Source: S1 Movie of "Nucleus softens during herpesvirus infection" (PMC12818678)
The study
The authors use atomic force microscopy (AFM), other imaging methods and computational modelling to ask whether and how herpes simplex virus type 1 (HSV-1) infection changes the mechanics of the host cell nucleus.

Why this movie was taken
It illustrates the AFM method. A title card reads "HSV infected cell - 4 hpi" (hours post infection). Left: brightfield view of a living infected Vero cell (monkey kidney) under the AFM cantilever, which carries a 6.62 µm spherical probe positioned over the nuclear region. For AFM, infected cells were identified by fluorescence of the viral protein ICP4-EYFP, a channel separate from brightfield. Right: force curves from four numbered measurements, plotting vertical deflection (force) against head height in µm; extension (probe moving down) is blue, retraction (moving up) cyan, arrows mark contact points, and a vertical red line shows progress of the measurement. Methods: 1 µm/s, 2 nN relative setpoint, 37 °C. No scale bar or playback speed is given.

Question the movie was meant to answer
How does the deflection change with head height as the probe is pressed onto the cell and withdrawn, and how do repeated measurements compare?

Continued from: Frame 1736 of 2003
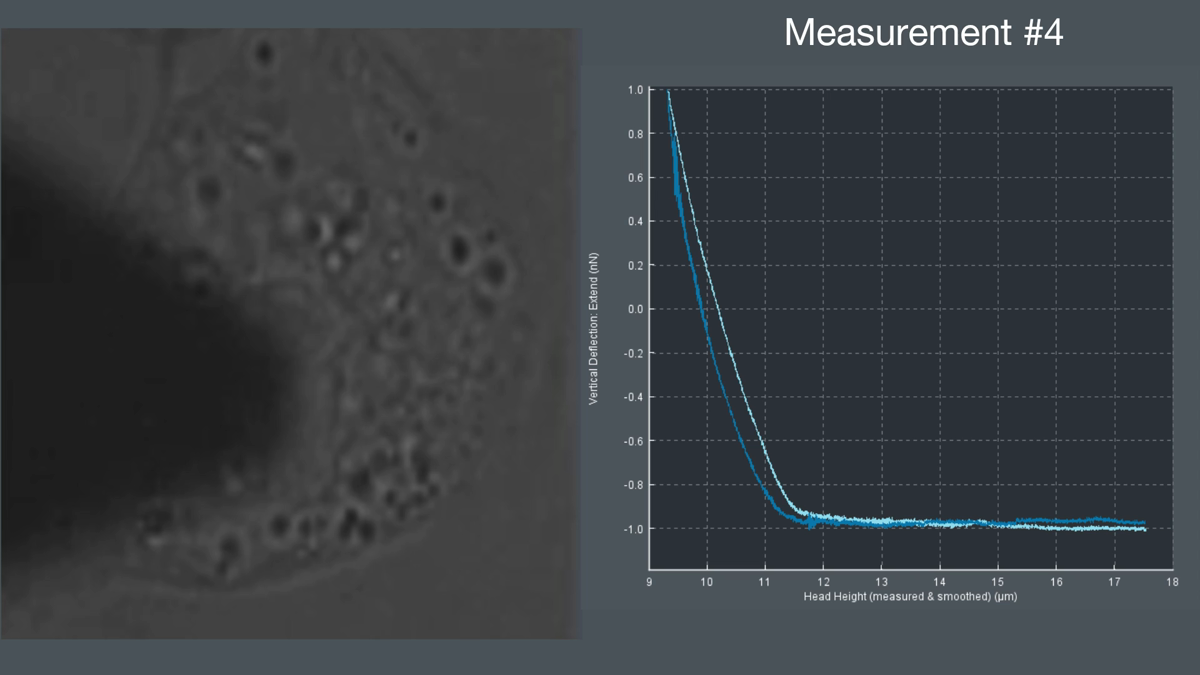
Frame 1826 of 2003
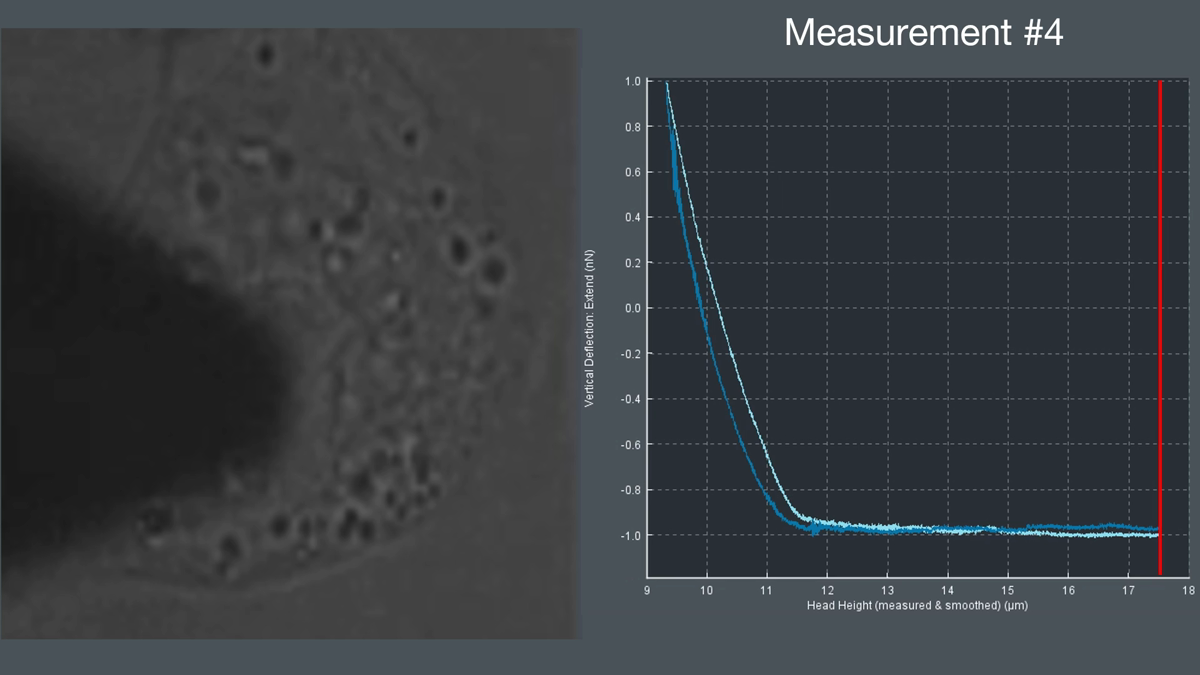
The infected cell is still unloaded as its fourth press approaches. The progress line has just appeared near 17.5 µm, but the cantilever has sharpened steadily through the interval, so the real probe has been descending and is closer to the membrane than the line suggests. The lower cluster, the marginal pair and the cytoplasm beside the probe show no shared outward movement yet. The curve is only rescaled and adds no new mechanical data.

The upper cluster beside the probable nucleus keeps changing throughout: its bright bodies brighten, dim and shift by small amounts, and a dimming happens to fall in the last frames before the line appears. The marginal pair and lower cluster keep their places meanwhile.

Because these changes occur before the bead touches the cell, reversible deformation near the nucleus cannot explain them. Vesicles moving through the focal plane are the likely cause, so the cytoplasm remains active after three presses.

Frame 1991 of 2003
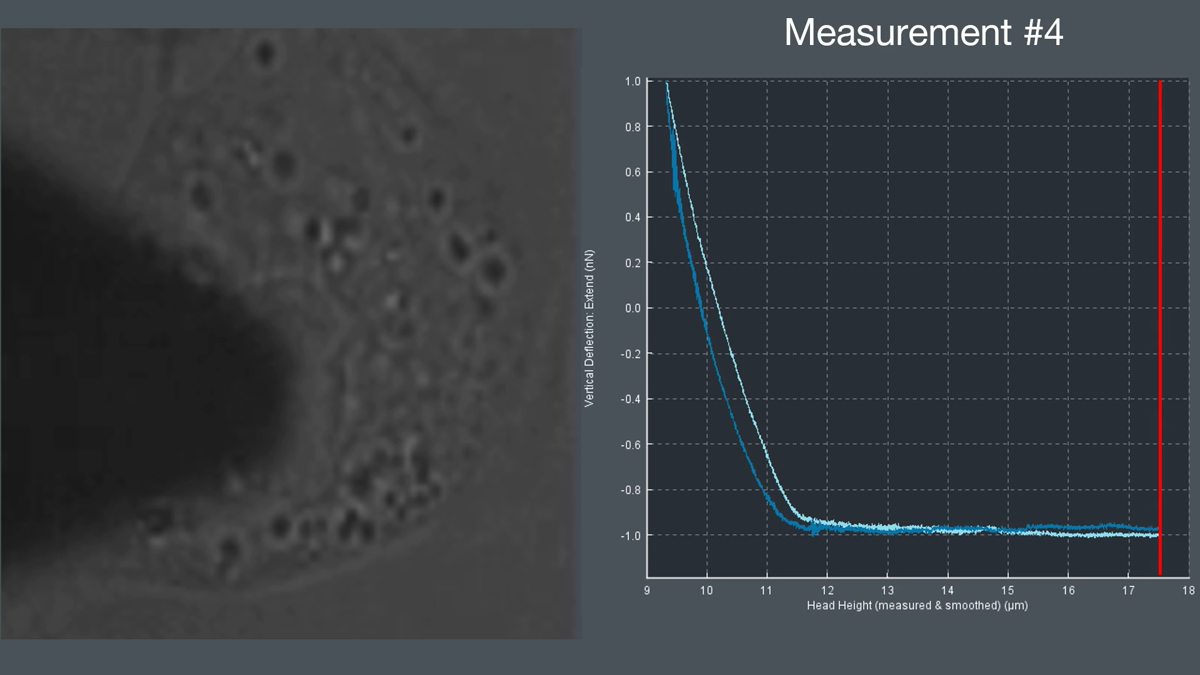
The infected cell takes its fourth press, and its interior again spreads sideways and springs most of the way back. Outward movement starts near frame 1845, peaks near 1902, when the line is near 9.3 µm, and is largely undone by 1960. The lower cluster and the probable nuclear border shift by about a quarter of a large granule's width, the marginal pair by about a tenth, and the lower rim bulges too, much as in the first three presses.

The brightfield then freezes near frame 1965 with about 10 to 20% of the displacement left, as at the same stage of earlier presses. The line reaches 17.5 µm over this still picture, and both traces lie near baseline, so release is recorded by the curve but full recovery of the cell is not seen.

Dark granules in the upper cluster become distinct before contact, and a pale body nearby shrinks to a small spot while the bead is leaving, without shared movement of its neighbours; vesicles crossing the focal plane are likely.

Across four presses the cell responds alike, with a persistent loop, similar heights at equal force and similar sideways displacement. Without an uninfected cell or a view of the nucleus, these curves cannot show what infection changed.

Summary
The infected Vero cell resists the bead through its cortex, cytoplasm, cytoskeleton and probably its nucleus, acting in series. After the 4 hpi title (frame 96), the cell appears spread, with granules around a smooth, probably nuclear zone (frame 166). It is then pressed four times to about 2 nN. Each press is visible in the cell itself: cytoplasm, granules and nearby rim spread outward from the probe and return, with peaks near frames 415, 910, 1406 and 1902. The shift is about a quarter of a large granule's width close to the probe and about a tenth at the marginal pair, and it is very similar each time.

The presses are evenly spaced, about 496 frames apart, with movement lasting about 120 frames, and the brightfield runs without evident cuts from about frame 245 to 1965, when it freezes before the last recovery is complete. At the stated 1 µm/s, about 2.5 µm in and out would take roughly 5 s, which implies a cycle of about 20 s. The progress line turns at nearly the right moments but is a smoothed pointer, still parked when contact begins. Vesicles keep moving independently, and no blebbing or retraction appears. In other work on Vero cells, replication compartments coalesce around 4 hpi and push chromatin outward afterwards (PMC6832731), but the cantilever hides most of the nucleus, so this movie cannot link the force to that process.

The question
The movie answers this clearly for the curve's form and well for repeatability within one cell. Force stays nearly flat through the fluid, rises with increasing steepness from contact near 11.6–12 µm to about +1 nN near 9.3 µm, and falls back along a separate path on withdrawal. The two paths differ by about 0.25–0.3 nN at 10 µm in all four curves. Head travel from contact to peak reads as about 2.7, 2.5, 2.4 and 2.3 µm (frames 241, 716, 1296 and 1736), but this apparent fall sits in the weak foot of the curve. From 0.5 to 1.5 nN above baseline, travel is about 1.1 µm every time. The responses are therefore alike, with no convincing softening or stiffening; equal peaks only reflect the setpoint. Absolute stiffness needs fits and cantilever calibration, and one infected cell cannot show an effect of infection.

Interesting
1. The cell's loop persists through all four presses, suggesting viscous loss or poroelastic flow (fairly confident). The trace labelled retraction lies higher, whereas approach should lie above retraction in a viscoelastic body (PMC7413555), so the labels are probably swapped. Checking raw timestamps, varying speed and adding a hold would test both, with a stiff-glass control for drag.

2. The cell's interior is squeezed sideways reversibly by every press, probably because cytoplasm and nucleus conserve volume (confident about the movement, less about its cause). A remainder of roughly 5–20% just after lift-off fades later, which could be slow viscoelastic recovery (low confidence; close to noise, and the cantilever's shadow changes nearby). Side-view or nuclear-envelope imaging during indentation, in infected and mock-infected cells, would show how much is nuclear.

3. One granule in the upper cytoplasm creeps toward the cantilever while the outermost one ends farther out (frames 591, 1036, 1471, 1991). Both continue between presses, when the probe is withdrawn, which suggests that transport carries on through the experiment (moderately confident; focus limits it). Whether the cargo is host or viral is unknown. Continuous tracking with lysosome, lipid and capsid markers, with and without nocodazole and in unpressed cells, would test it.

